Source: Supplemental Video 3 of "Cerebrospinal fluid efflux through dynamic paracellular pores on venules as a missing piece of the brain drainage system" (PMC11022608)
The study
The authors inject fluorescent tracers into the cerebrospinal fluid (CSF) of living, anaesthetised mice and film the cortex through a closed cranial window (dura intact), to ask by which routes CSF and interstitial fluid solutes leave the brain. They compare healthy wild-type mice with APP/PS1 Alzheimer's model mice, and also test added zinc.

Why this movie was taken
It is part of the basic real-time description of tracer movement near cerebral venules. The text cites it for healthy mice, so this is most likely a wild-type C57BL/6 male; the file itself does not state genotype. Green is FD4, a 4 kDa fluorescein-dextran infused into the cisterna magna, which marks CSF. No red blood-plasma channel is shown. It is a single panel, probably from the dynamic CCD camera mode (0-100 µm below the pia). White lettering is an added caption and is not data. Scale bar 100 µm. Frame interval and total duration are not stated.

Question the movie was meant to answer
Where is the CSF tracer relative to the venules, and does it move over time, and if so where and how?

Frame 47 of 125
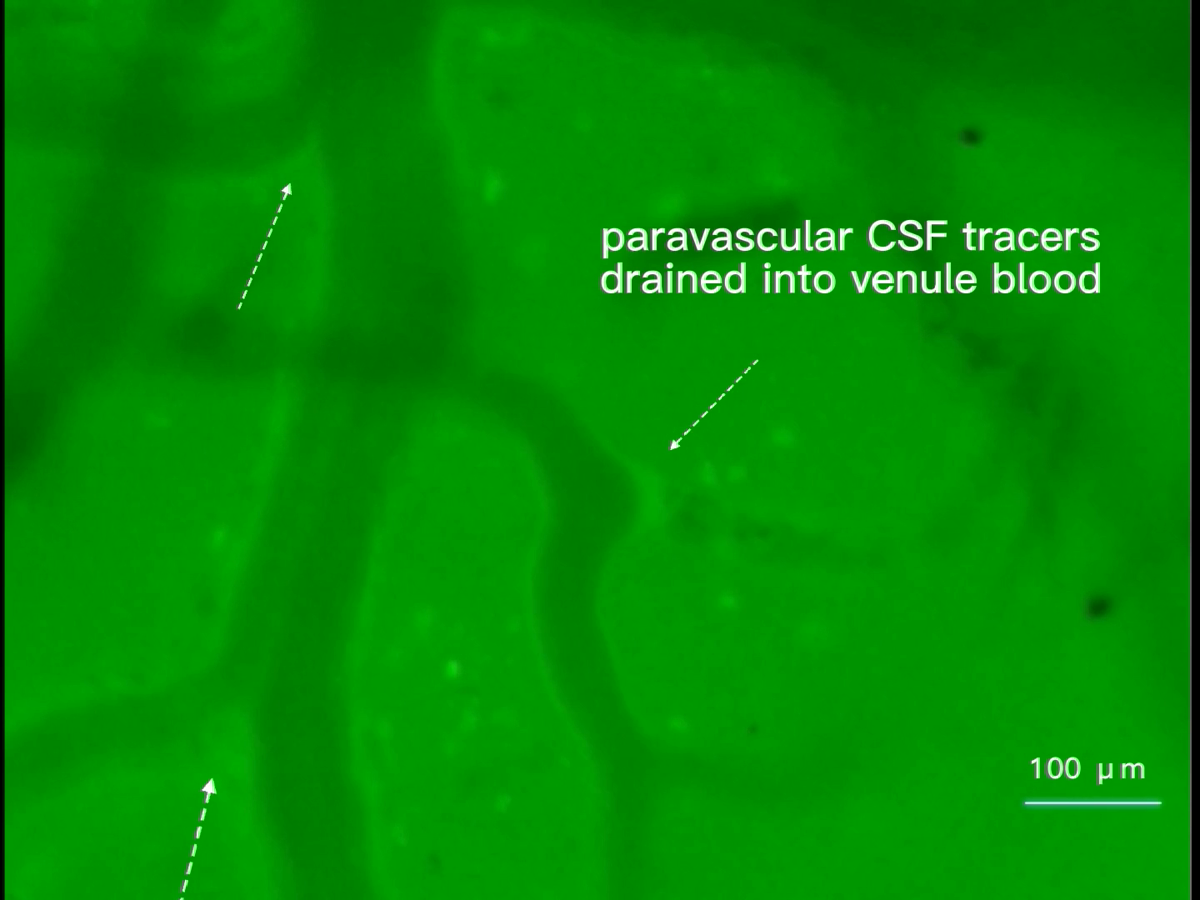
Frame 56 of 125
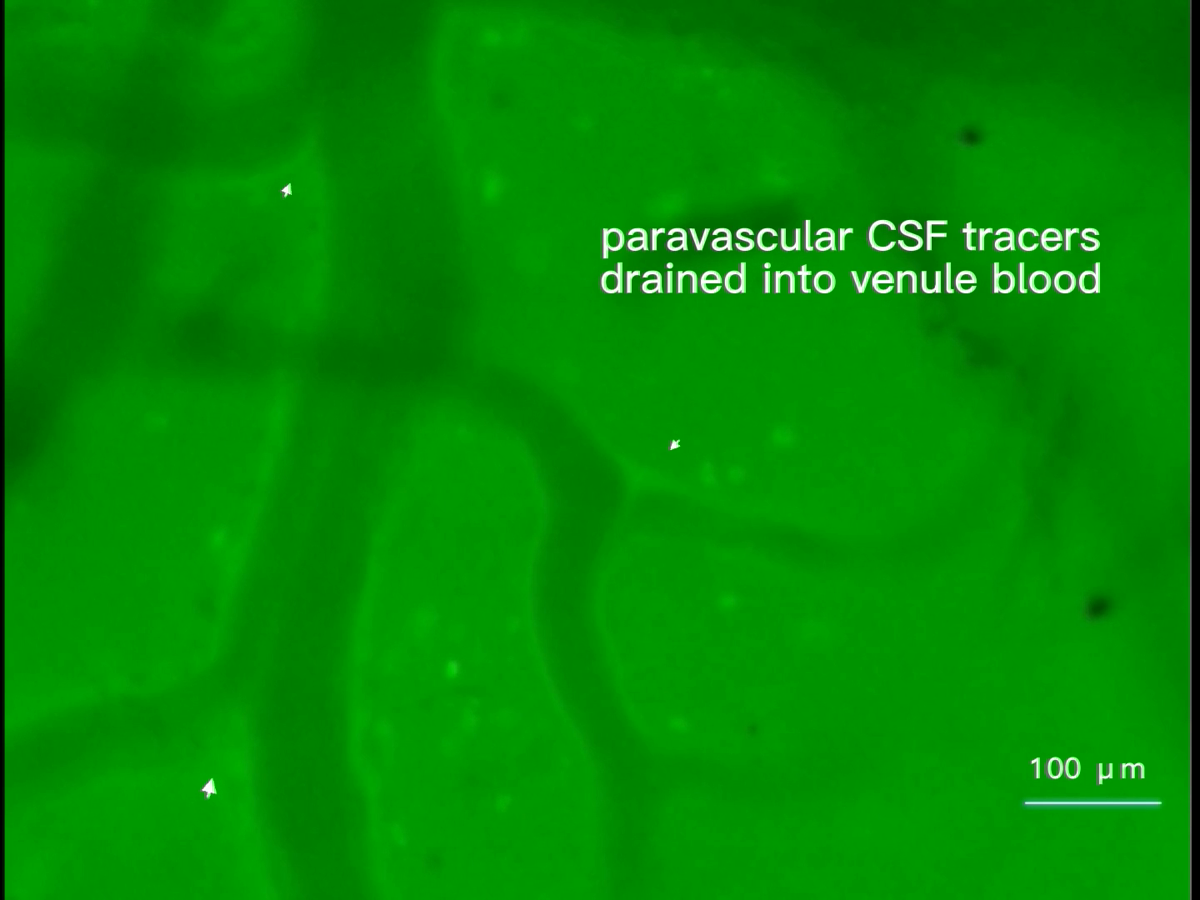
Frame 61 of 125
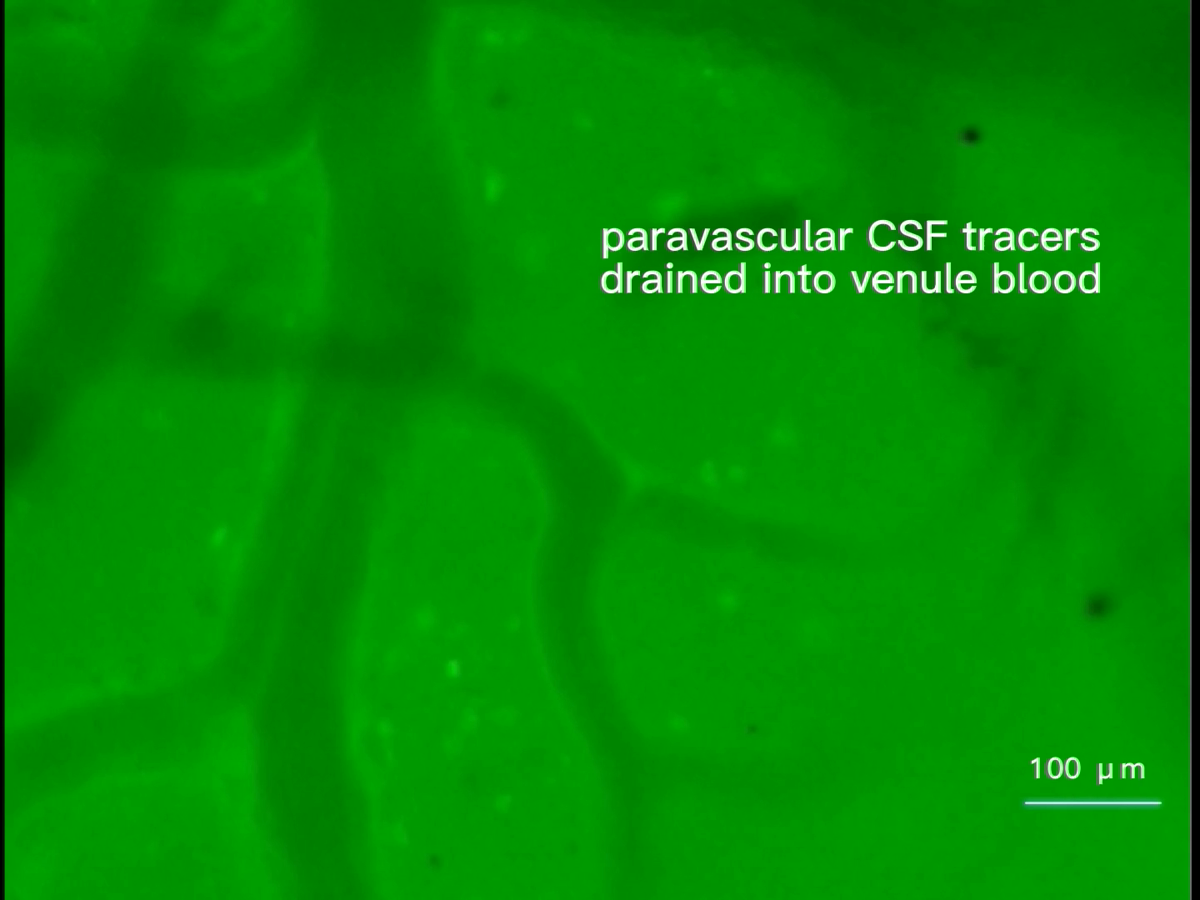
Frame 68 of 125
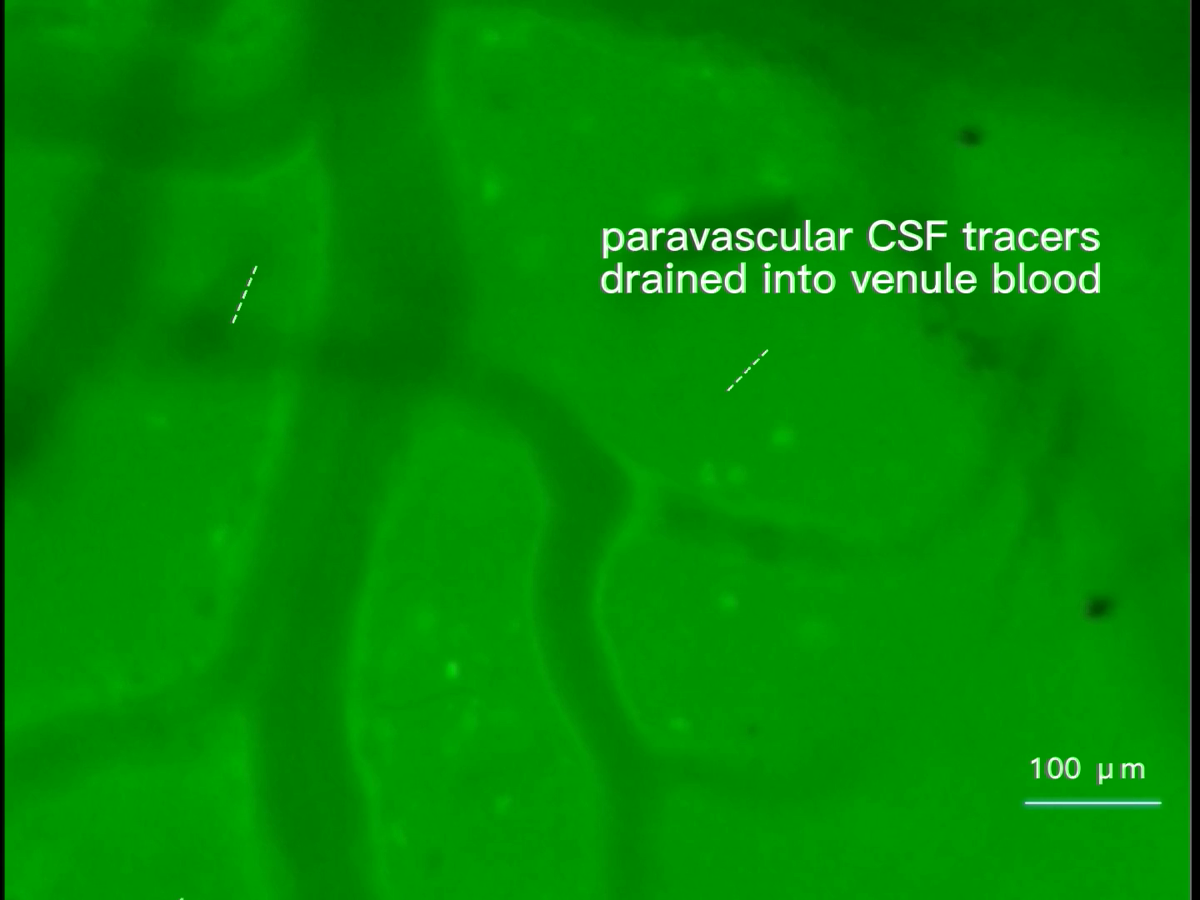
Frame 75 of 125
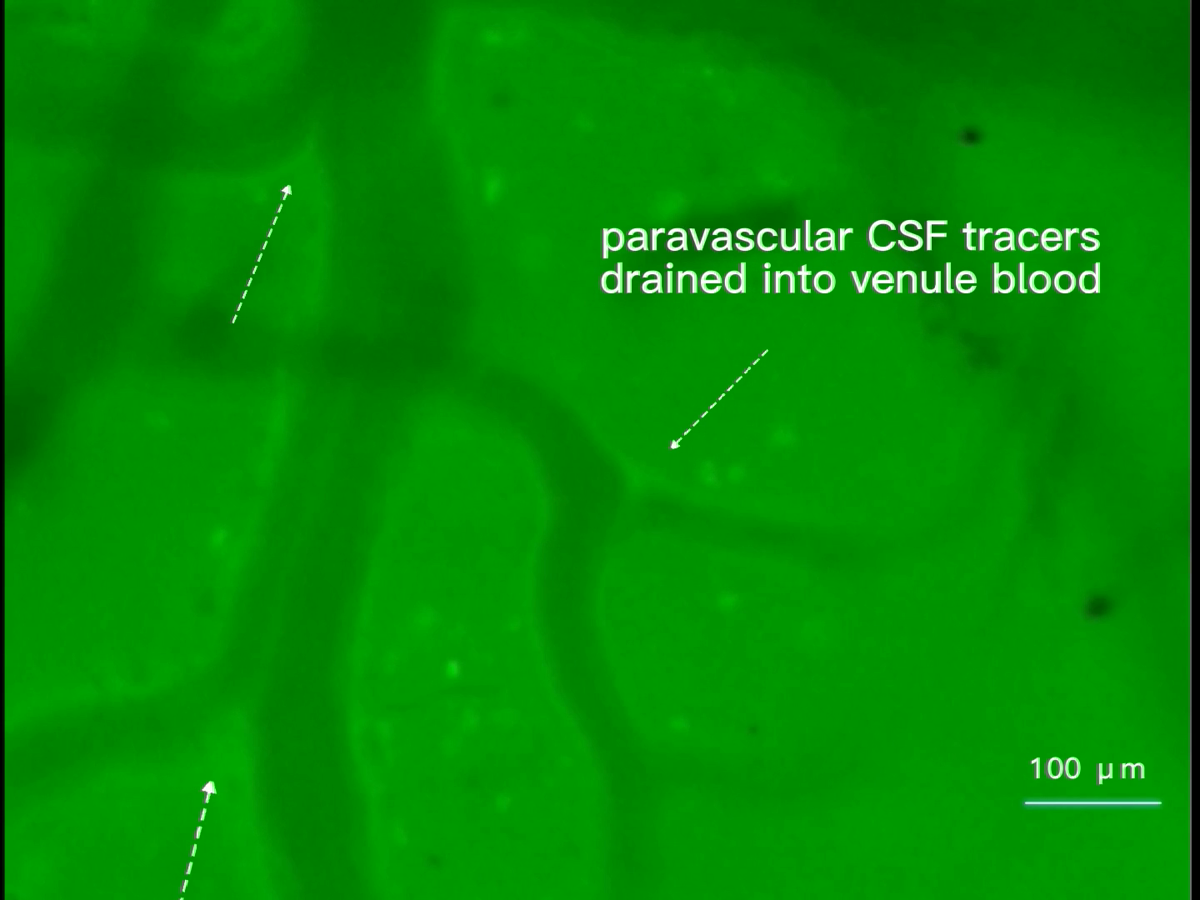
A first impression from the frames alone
Each stall leaves a bright red-cell-free gap at the venule mouth, usually followed by a short-lived bright line along the receiving vein. Seen: blood withdraws from the last 15-25 µm of the small venule and the gap is usually brighter than tissue. A line over 100 µm long appears along the same side of the curved branch at frames 50, 68, 86 and 122, then fades. The opposite rim and nearby bright cells hardly change, so focus is an unlikely cause. Inference: a small volume of fluorescent or cell-free plasma may be released in pulses, so any solute exchange here could be intermittent and gated by flow. Known: plasma is nearly all fluid, whereas brain extracellular space is roughly a fifth of tissue volume. Plasma could therefore outshine tissue with less FD4 than interstitial fluid holds, and brightness alone does not prove local entry through the wall.

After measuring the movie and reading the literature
Side-vein flow stalls rhythmically, then releases bright fluid
In one mouse-brain movie, blood in one small side vein stalled seven times at even intervals and left a red-cell-free gap at its mouth, and after four of the seven stalls a clear bright line ran briefly along the receiving vein, which looks more like dye-containing plasma joining the stream than proof of fluid crossing the vein wall there.

What cannot be settled comes first. There is no plasma dye, no intravenous-only control, no frame interval and no breathing record, so the cause is untested. The evidence is one junction in one movie; none of four other movies opened clearly repeats it.

What is seen: a small venule joins a curved branch. At its mouth blood stops, clumps and draws back seven times. The gap is brighter than tissue in six of seven first pictures; frame 29 is the exception. A clear line along the same side of the branch follows four of seven stalls (frames 50, 68, 86, 122; contrast 5.7-7.3 against about 2.2) and only a weak one follows the other three. The file has 36 distinct pictures, each held for 2-4 frames, so each stage is one or two pictures.

The first reader dismissed focus too quickly. Rim contrast rises with focus (rho 0.66), and the opposite rim also brightens after the clear events. After correction the clear lines stay 2.8-4.6 grey levels high, and equally sharp pictures lack them. Focus contributes but does not make the line.

The added fact is rhythm. All seven onsets are five distinct pictures apart, and nearby tissue brightness and focus share the period. Random plugging does not do that. Breathing is a natural suspect, but displacement was periodic only in some regions, and an aliased heartbeat remains possible.

During stalls the branch's dark column spreads about 2.3 um towards the venule while the far edge hardly moves. This fits two streams side by side: when side inflow stops, the main stream takes its lane; when it returns, it first delivers the cell-free plug. Cell-free zones at converging junctions appear in simulation. Plasma already holding FD4 could look brighter than tissue, so local wall entry is not needed. But the line peak lies at the edge of the stalled column, so a perivascular share is possible.

The source says tracer enters by pores and runs along the inner wall in Videos 2 and 3, and mentions pulses in Video 7. Fig 1D shows a similar bright slit. I found no mention of stalls, gap or rhythm. Video 2 has one suggestive picture; Videos 1, 4 and 7 do not show the sequence.

Conclusion: a real, evenly spaced flow event at this site, most likely ordinary plasma layering (about 65%). It offers a simpler reading of the caption here and neither proves nor disproves drainage. A plasma dye in a second colour would decide.

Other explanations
1. Local entry of CSF tracer through a wall pore at the mouth (authors' reading). For: a permanently bright wedge lies at the upper corner of the mouth; the gap is brighter than tissue in 6 of 7. Against: tracer already in plasma gives the same picture; no pore is resolved; plasma is nearly all fluid, so brightness needs no local source. Not testable here. About 12%.
2. Perivascular fluid seen outside the wall as the column narrows. For: line peak near the outer edge; both rims brighten after the clear events. Against: the venule-side effect is much larger. About 13%.
3. Focus or motion artefact alone. For: focus and brightness share the cycle; rho 0.66 with the spot. Against: equally sharp pictures lack the line, residuals stay high, and cells visibly clump. About 7% for the line, less for the gap.
4. Leukocyte plug causing random stalls. Against: 7 of 7 onsets are evenly spaced. About 3%.

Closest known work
Nearest opened: PMC11022608 (source): same line along the inner wall, explained by pores; does not tie it to stalls or to tracer already in plasma. PMC4735796 (opened in passages): two-dimensional simulation with a cell-free region at the tip of a converging junction; same geometry, but steady flow, no tracer, no stall. PMC8754422 (opened in passages): review of capillary stalling from leukocytes or pericytes; different vessel, not rhythmic. Abstract openings only, not opened: PMC11291892, CSF dextran labels perivenous less often than periarterial spaces; PMC12340613, capillary stalls and oxygen. Left as new: in one junction, evenly spaced stalls followed in 4 of 7 by a clear same-side line. I found no paper on this in the ten searches allowed, which is a limited search.

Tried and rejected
Looped picture content: none, only held frames. Drift: sub-pixel after frame 1. Focus as full cause: rejected by regression and sharp-frame comparison, but focus does contribute. Movement of the whole branch: far edge nearly still. Whole-field displacement as a clean breathing trace: not established; only some regions and axes are periodic. Video 7 as a replicate: tissue focus cycles (AC about 0.9 at lag 8-9), but mouth brightness does not follow (AC -0.03 to -0.20; correlation with focus -0.13), so it came out negative. Video 1: focus cycles (AC 0.89 at lag 8), no stall sequence seen. Video 4: overview frames only, no such sequence seen.

